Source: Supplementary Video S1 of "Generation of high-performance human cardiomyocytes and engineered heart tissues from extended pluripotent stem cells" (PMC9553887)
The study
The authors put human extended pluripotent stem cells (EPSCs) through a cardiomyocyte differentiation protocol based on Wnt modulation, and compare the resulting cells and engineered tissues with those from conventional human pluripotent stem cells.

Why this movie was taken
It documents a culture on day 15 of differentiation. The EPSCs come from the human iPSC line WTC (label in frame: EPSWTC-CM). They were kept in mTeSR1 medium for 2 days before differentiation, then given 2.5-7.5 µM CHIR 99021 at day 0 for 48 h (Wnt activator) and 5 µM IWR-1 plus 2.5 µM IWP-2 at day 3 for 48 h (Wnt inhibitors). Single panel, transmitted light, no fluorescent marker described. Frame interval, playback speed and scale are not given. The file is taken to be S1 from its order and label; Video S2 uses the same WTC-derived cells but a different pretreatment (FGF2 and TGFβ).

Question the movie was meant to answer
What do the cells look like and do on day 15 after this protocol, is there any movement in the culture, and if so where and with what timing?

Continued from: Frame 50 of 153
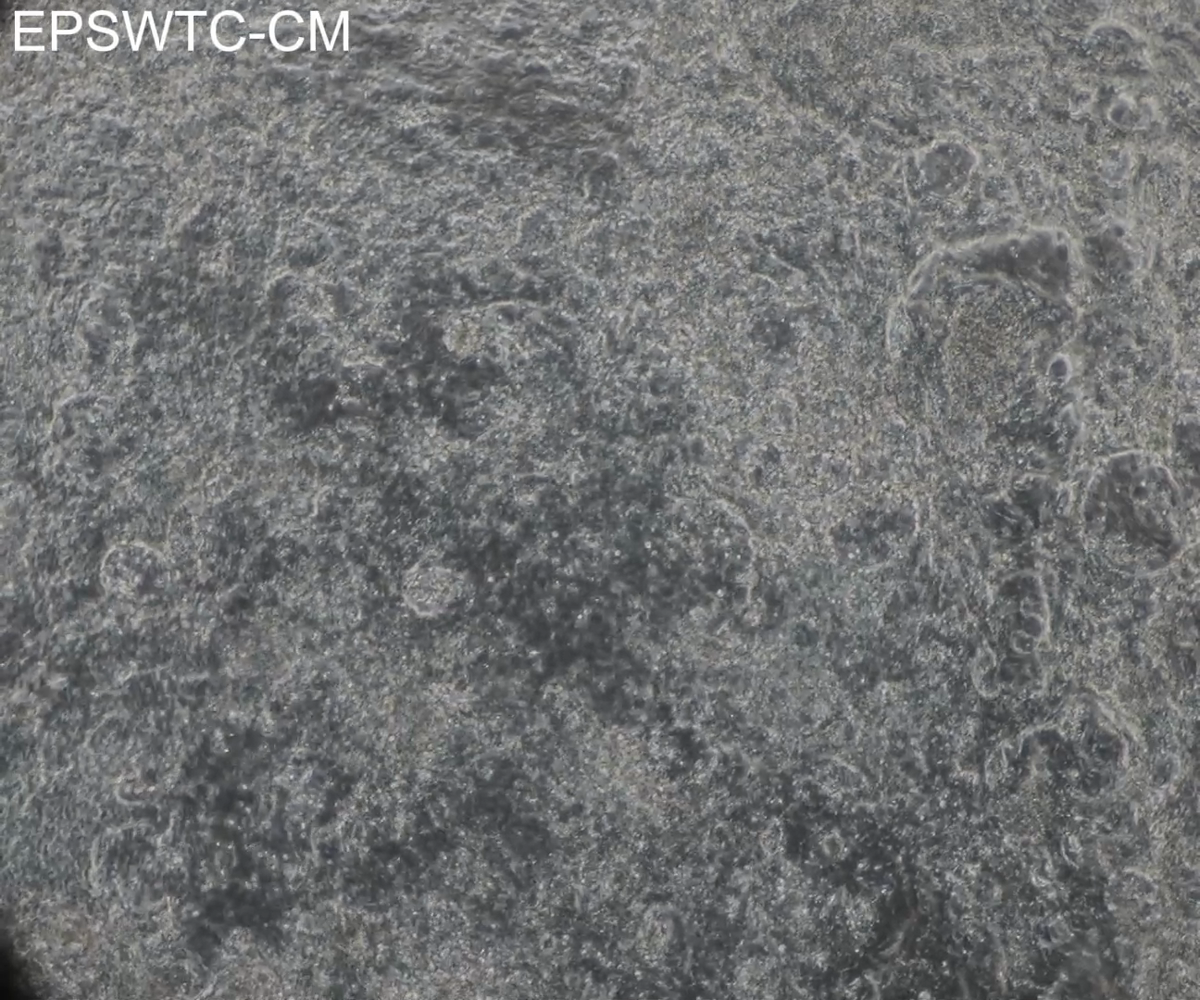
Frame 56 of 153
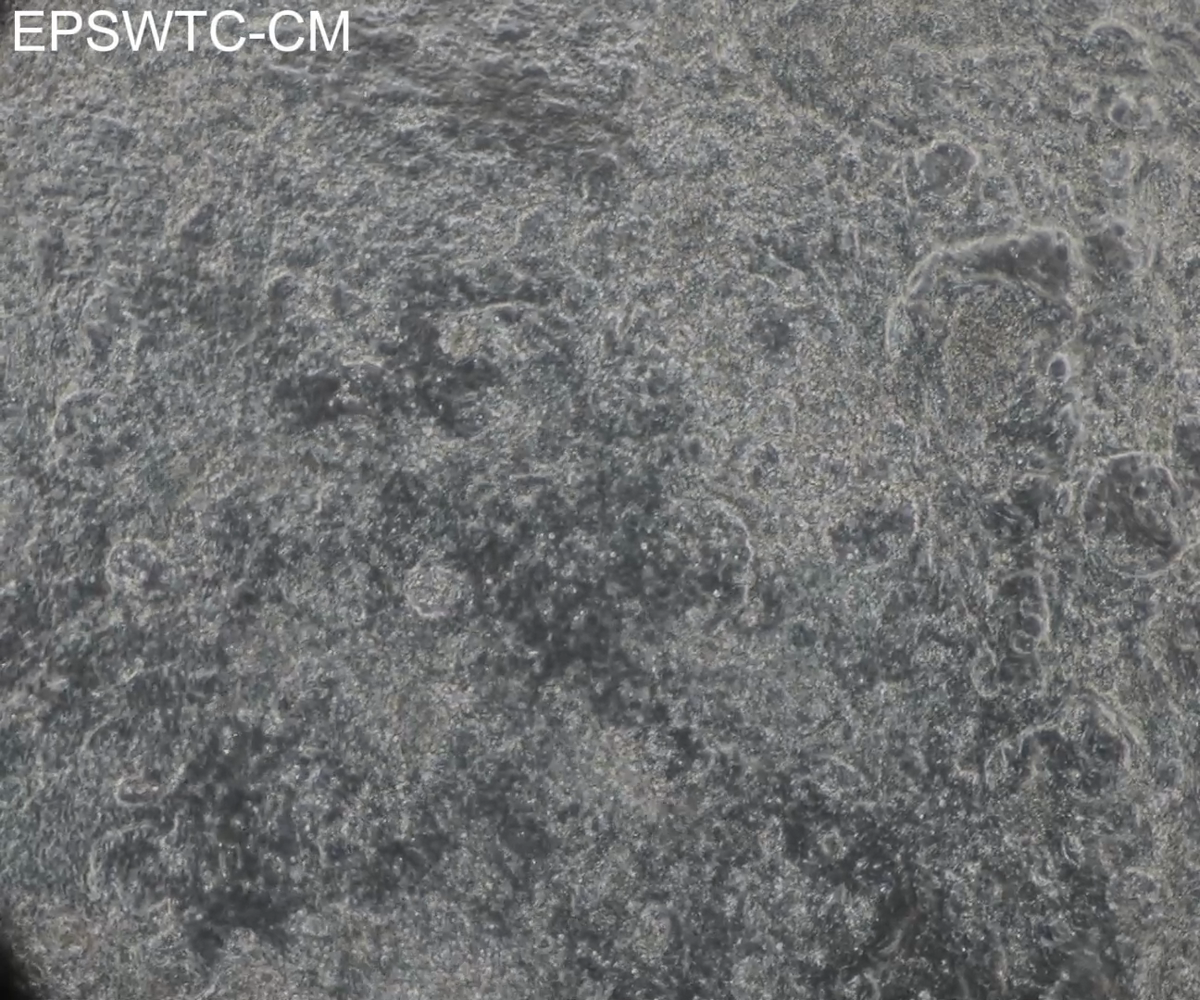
The third contraction travels inward from the vesicle to the cluster, on schedule. The vesicle moves toward the cluster by about 7% of the cluster's width, and the tissue around it is most shortened near frame 52. The band between them follows at about frame 53, and the cluster itself narrows by some 5%, grows taller across that line and becomes round by about frames 55 to 56. The gap between vesicle and cluster closes by roughly a tenth of the cluster's width. In the last frame or two the cluster starts to move away from the vesicle.

The centre is therefore contracting now, even though its displacement is small: the cluster is pulled from both sides as the shortening crosses it, so its shape reports the contraction better than its position.

Each region shortens about 26 to 27 frames after its previous contraction, so the rhythm is regular so far. The same order in every beat fits a travelling wave of excitation and argues against an independent weak focus near the vesicle. The large cysts deform very little.

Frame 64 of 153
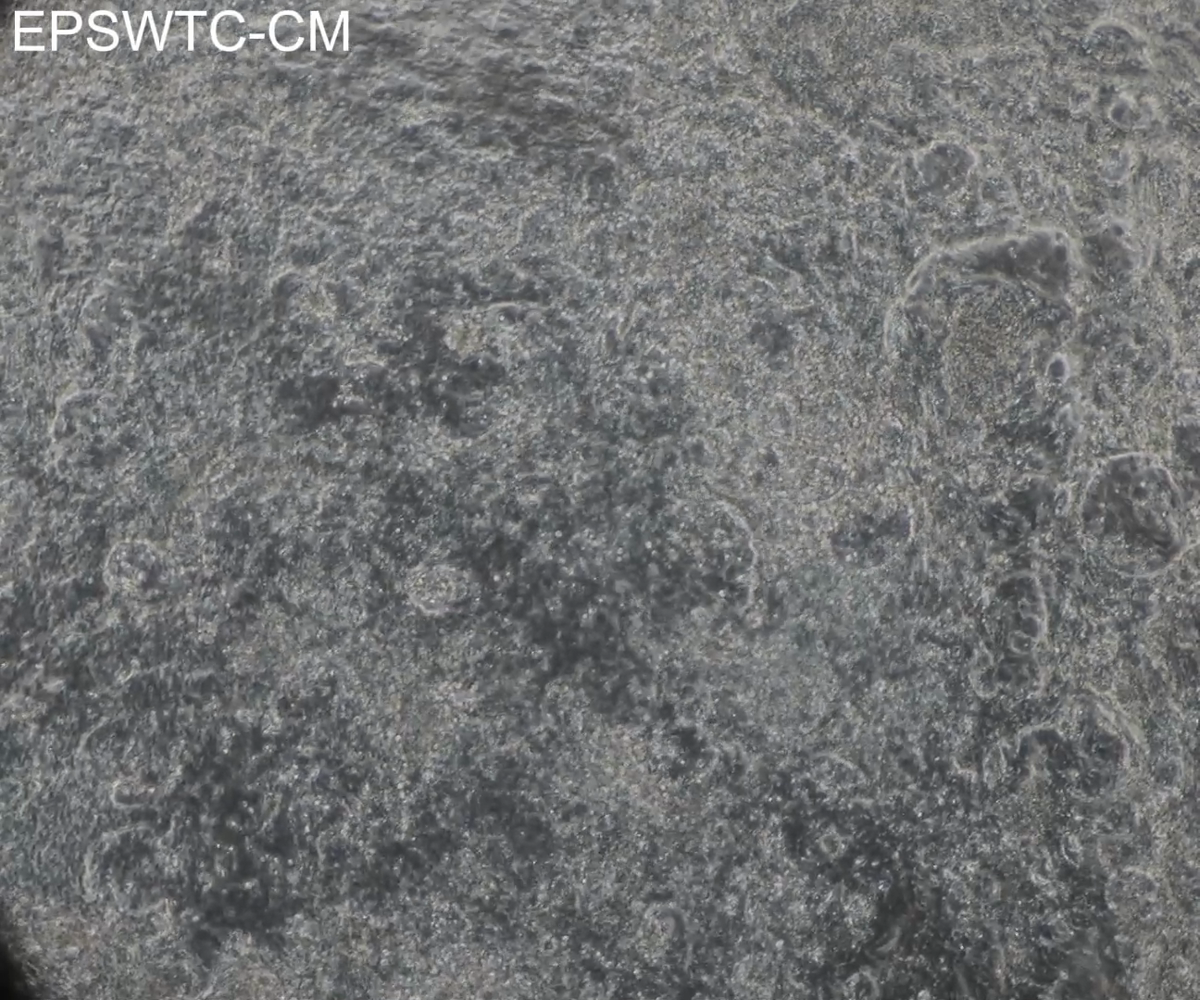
The third contraction crosses the centre with full strength and reaches the curved border. The cluster moves away from the vesicle by about 6% of its width, with half of its whole swing complete at frame 58, and returns from round to elongated as its own tissue relaxes. The dark area is most shortened near frame 60, when cluster and border come closest, and tissue at the border peaks near frame 64. The border first follows the pull toward the cluster and then swings toward the cysts.

This swing is as large as in the two earlier beats and comes 27 frames after the second, so the centre neither skips nor weakens. Calcium release and the number of myocytes taking part are probably much the same from beat to beat.

The folded structure slips outward as tension falls on the vesicle side, while the vesicle moves only a little. Edge release while the centre contracts is what a wave narrower than the sheet would produce. The cysts again stay almost undeformed.

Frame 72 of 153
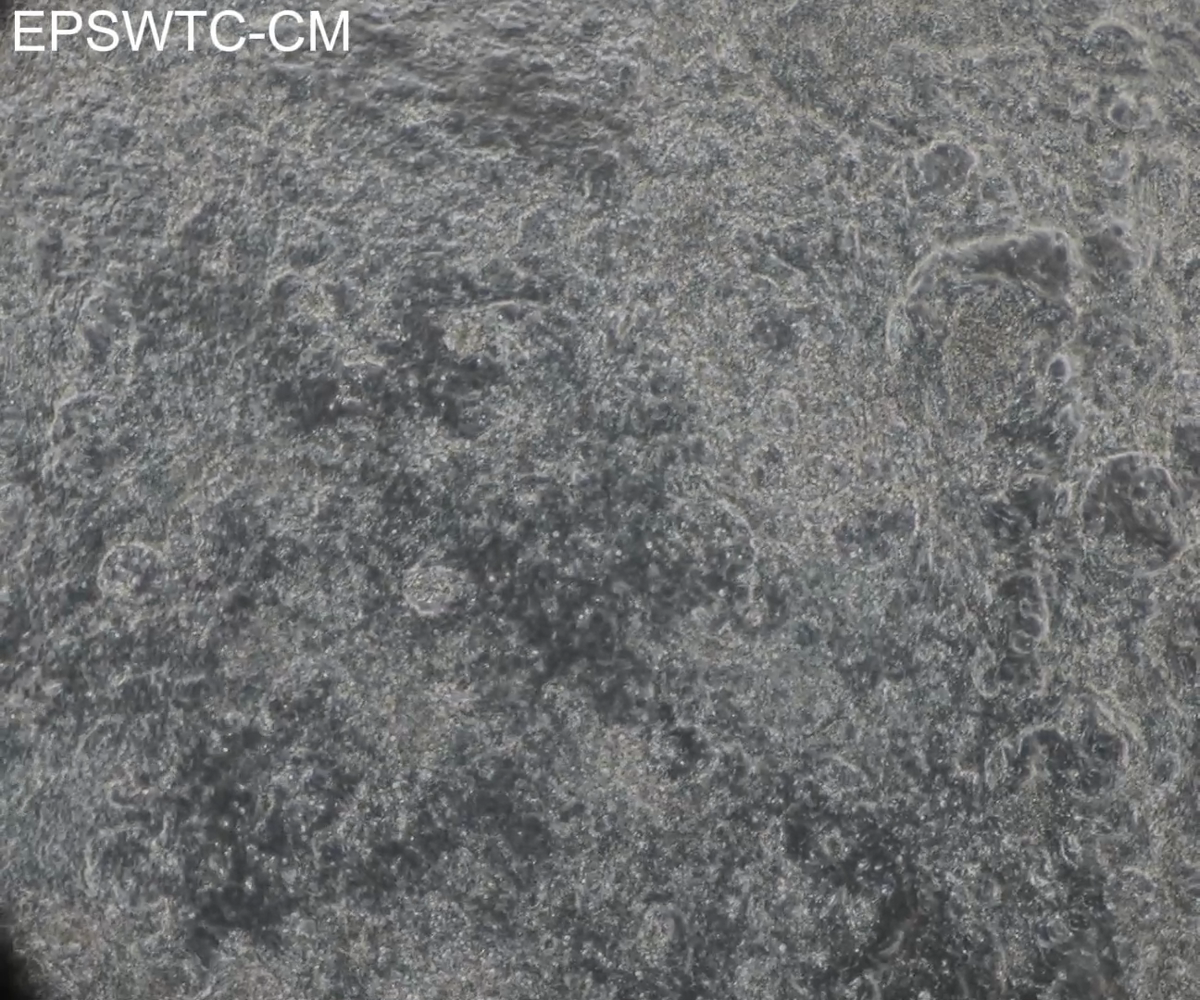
The third contraction moves into the tissue beyond the curved border, and the centre relaxes behind it. The dark patch there shrinks to about half its extent, with the strongest shortening near frame 68, while the border is carried toward the cysts and then drifts back. The cluster returns toward the vesicle by about 6% of its width and stays elongated, its resting shape. As before, calcium removal and cross-bridge detachment would let each region lengthen once the wave has passed.

At the opposite side the next beat is beginning. The vesicle and the folded structure slide outward, and from about frame 69 the outermost tissue near the fold starts to shorten. The vesicle's rim becomes nearly circular just before the new shortening reaches it, so its recovery shows that its own tissue is at rest.

One wave is thus reaching the far side as another enters, which means that crossing the sheet takes most of a beat interval. The large cysts remain almost undeformed.

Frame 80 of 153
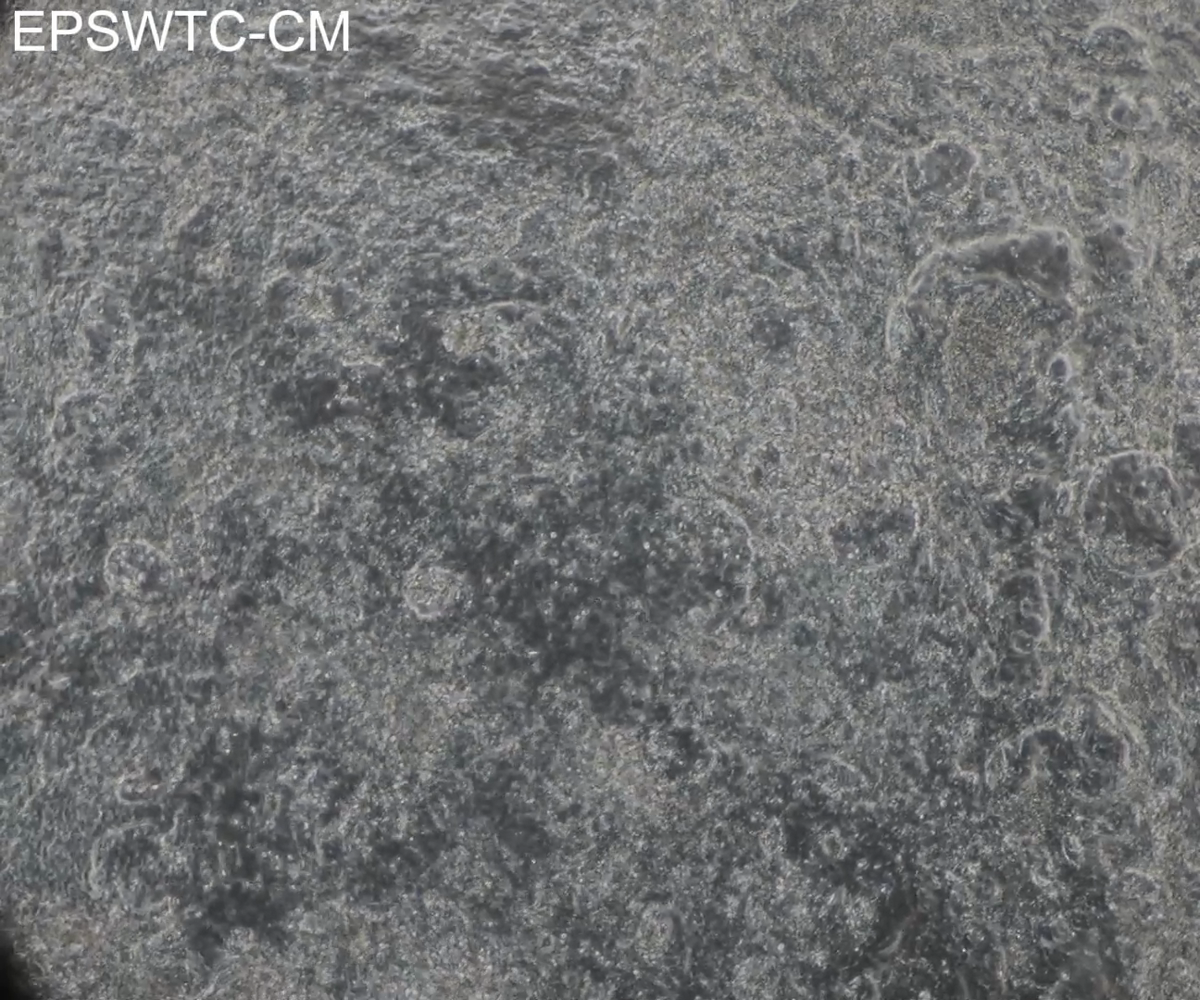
The fourth contraction spreads inward from the vesicle side. Tissue around the folded structure is most shortened near frame 75 and draws the fold inward by about one seventh of the cluster's width. The vesicle follows from about frame 76, and its surroundings peak near frame 79. By the last frames the cluster narrows and becomes rounder while creeping toward the vesicle, so the shortening is reaching it. At the far side the patch beyond the curved border regains its extent as it relaxes.

The fold's tissue contracts most strongly here, by about 9% in area, against about 4% around the vesicle and cluster. Denser or better aligned myocytes near the fold, or softer surroundings, could account for this; the movie cannot separate them.

These events come about 27 frames after their counterparts in the previous beat and in the same order. A regular wave entering from this side fits better than a local focus that the centre answers only sometimes. The large cysts shift slightly without deforming much.

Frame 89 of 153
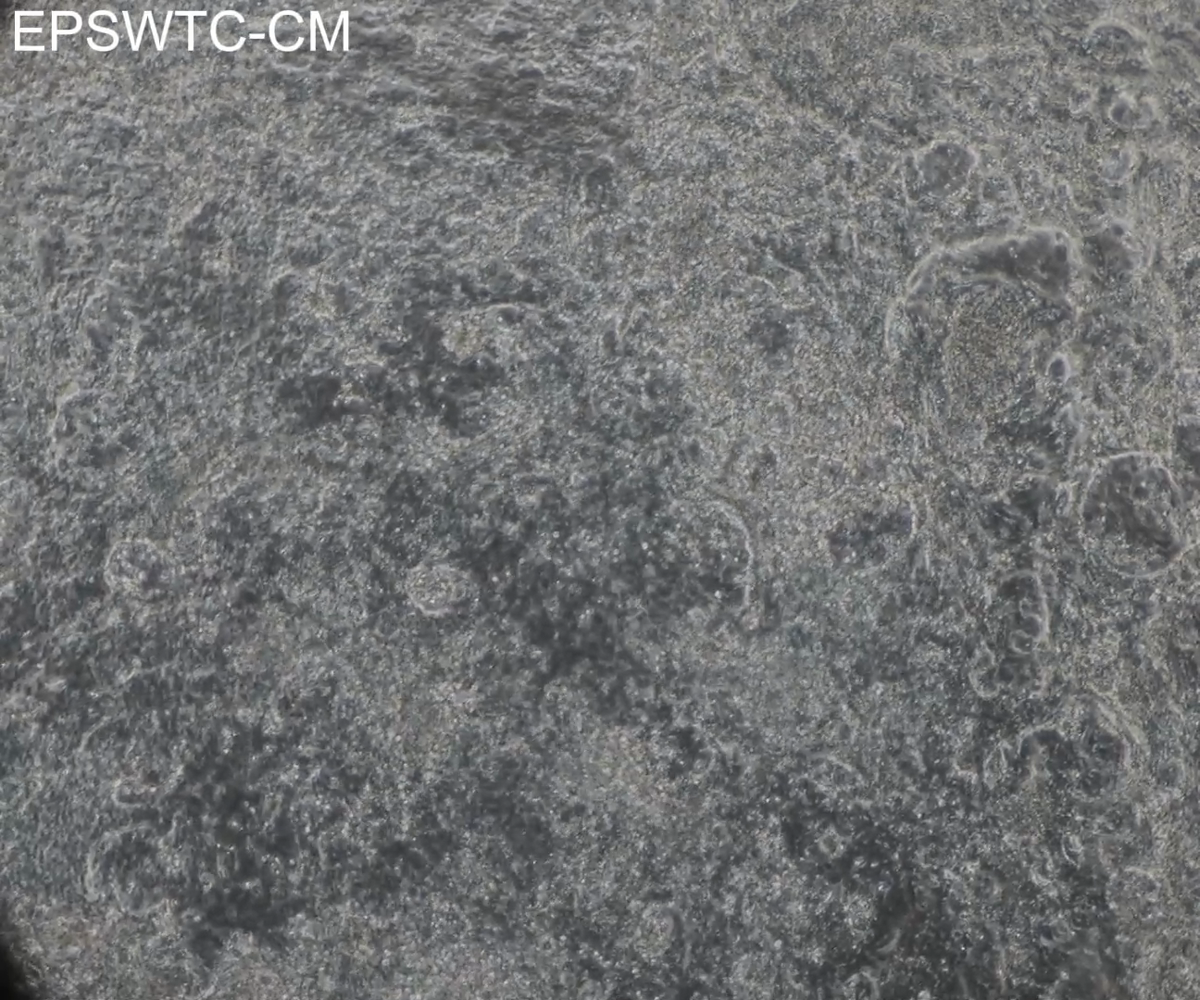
The fourth contraction crosses the centre. The cluster is roundest and narrowest near frame 83, then moves away from the vesicle by about 8% of its width by frame 89 and lengthens again. The dark area shortens next, with its peak near frame 87, and draws cluster and curved border together. The patch past the border is pulled toward the dark area, but it has not yet shrunk, so its own contraction is still to come.

The sequence from the folded structure to the vesicle, cluster and dark area is again the same, and the swing of the cluster matches its earlier ones. A repeated order with undiminished strength fits excitation spreading through coupled myocytes better than mechanical drag, which should weaken with distance.

Half of the cluster's swing is complete 27 frames after the same point in the third beat, so the rhythm is steady. On the vesicle side the fold slips outward as tension falls. The large cysts hardly deform, either because few myocytes lie there or because the tissue is firmly anchored.

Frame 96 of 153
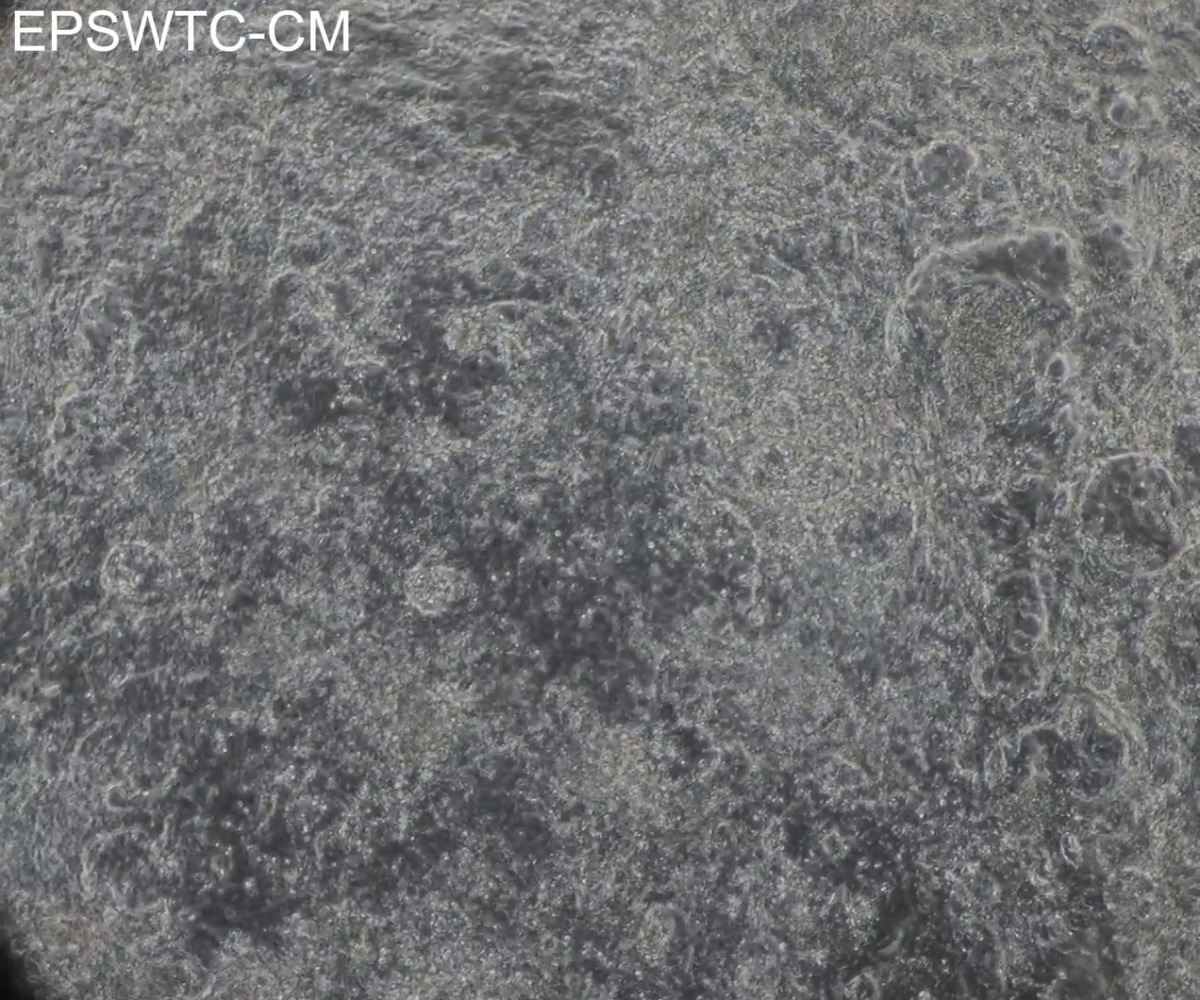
The contraction passes the curved border and enters the patch beyond it. Tissue at the border is most shortened near frame 91. The border then swings toward the cysts, and the dark patch contracts in its turn, losing about 8% of its area with the peak near frame 95. Its dark appearance shrinks much more, to about half, probably because shortening cells thicken and change the contrast. The patch is therefore actively contracting, or at least being compressed, in these frames.

Behind the wave the cluster slides back toward the vesicle from about frame 93, still elongated, and the dark area lengthens. Border and cluster move apart because the zone between them is relaxing while the patch ahead pulls.

The vesicle and the folded structure slide outward over the same frames, drawn toward the outermost tissue where the next shortening is starting. Movement at the two sides coincides because one beat is ending on its way past the border as the next begins near the fold, so it does not show a shared release. The cysts stay nearly still.

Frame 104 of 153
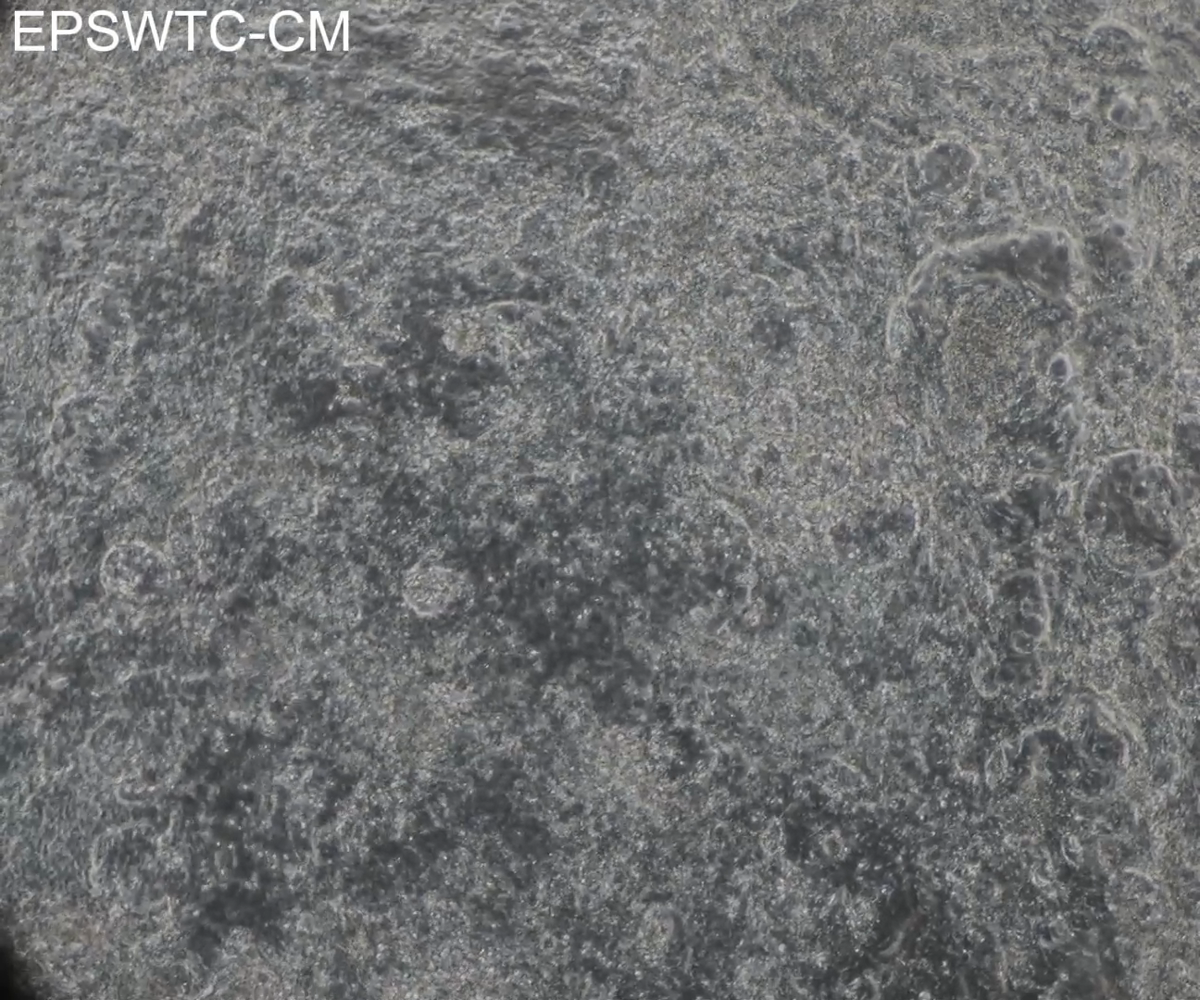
The fifth contraction takes hold on the vesicle side, with full strength. Outer tissue shortens from about frame 97 and the zone around the folded structure is most contracted near frame 101, losing about 9% of its area. The fold moves inward by about a tenth of the cluster's width, and the vesicle starts to follow from about frame 101. The cluster creeps back toward the vesicle by some 4% of its width but keeps its elongated shape, so the shortening has not reached it.

The outermost tissue last began to shorten about 27 frames ago, which keeps the rhythm.

Beyond the curved border the dark patch broadens and darkens again as its myocytes relax, without needing any pull from the centre. Its changes follow the same cycle as the rest of the sheet, only later. A contraction that begins at one side while the other relaxes fits a wave that needs most of the beat interval to cross. The cysts shift slightly as a block.

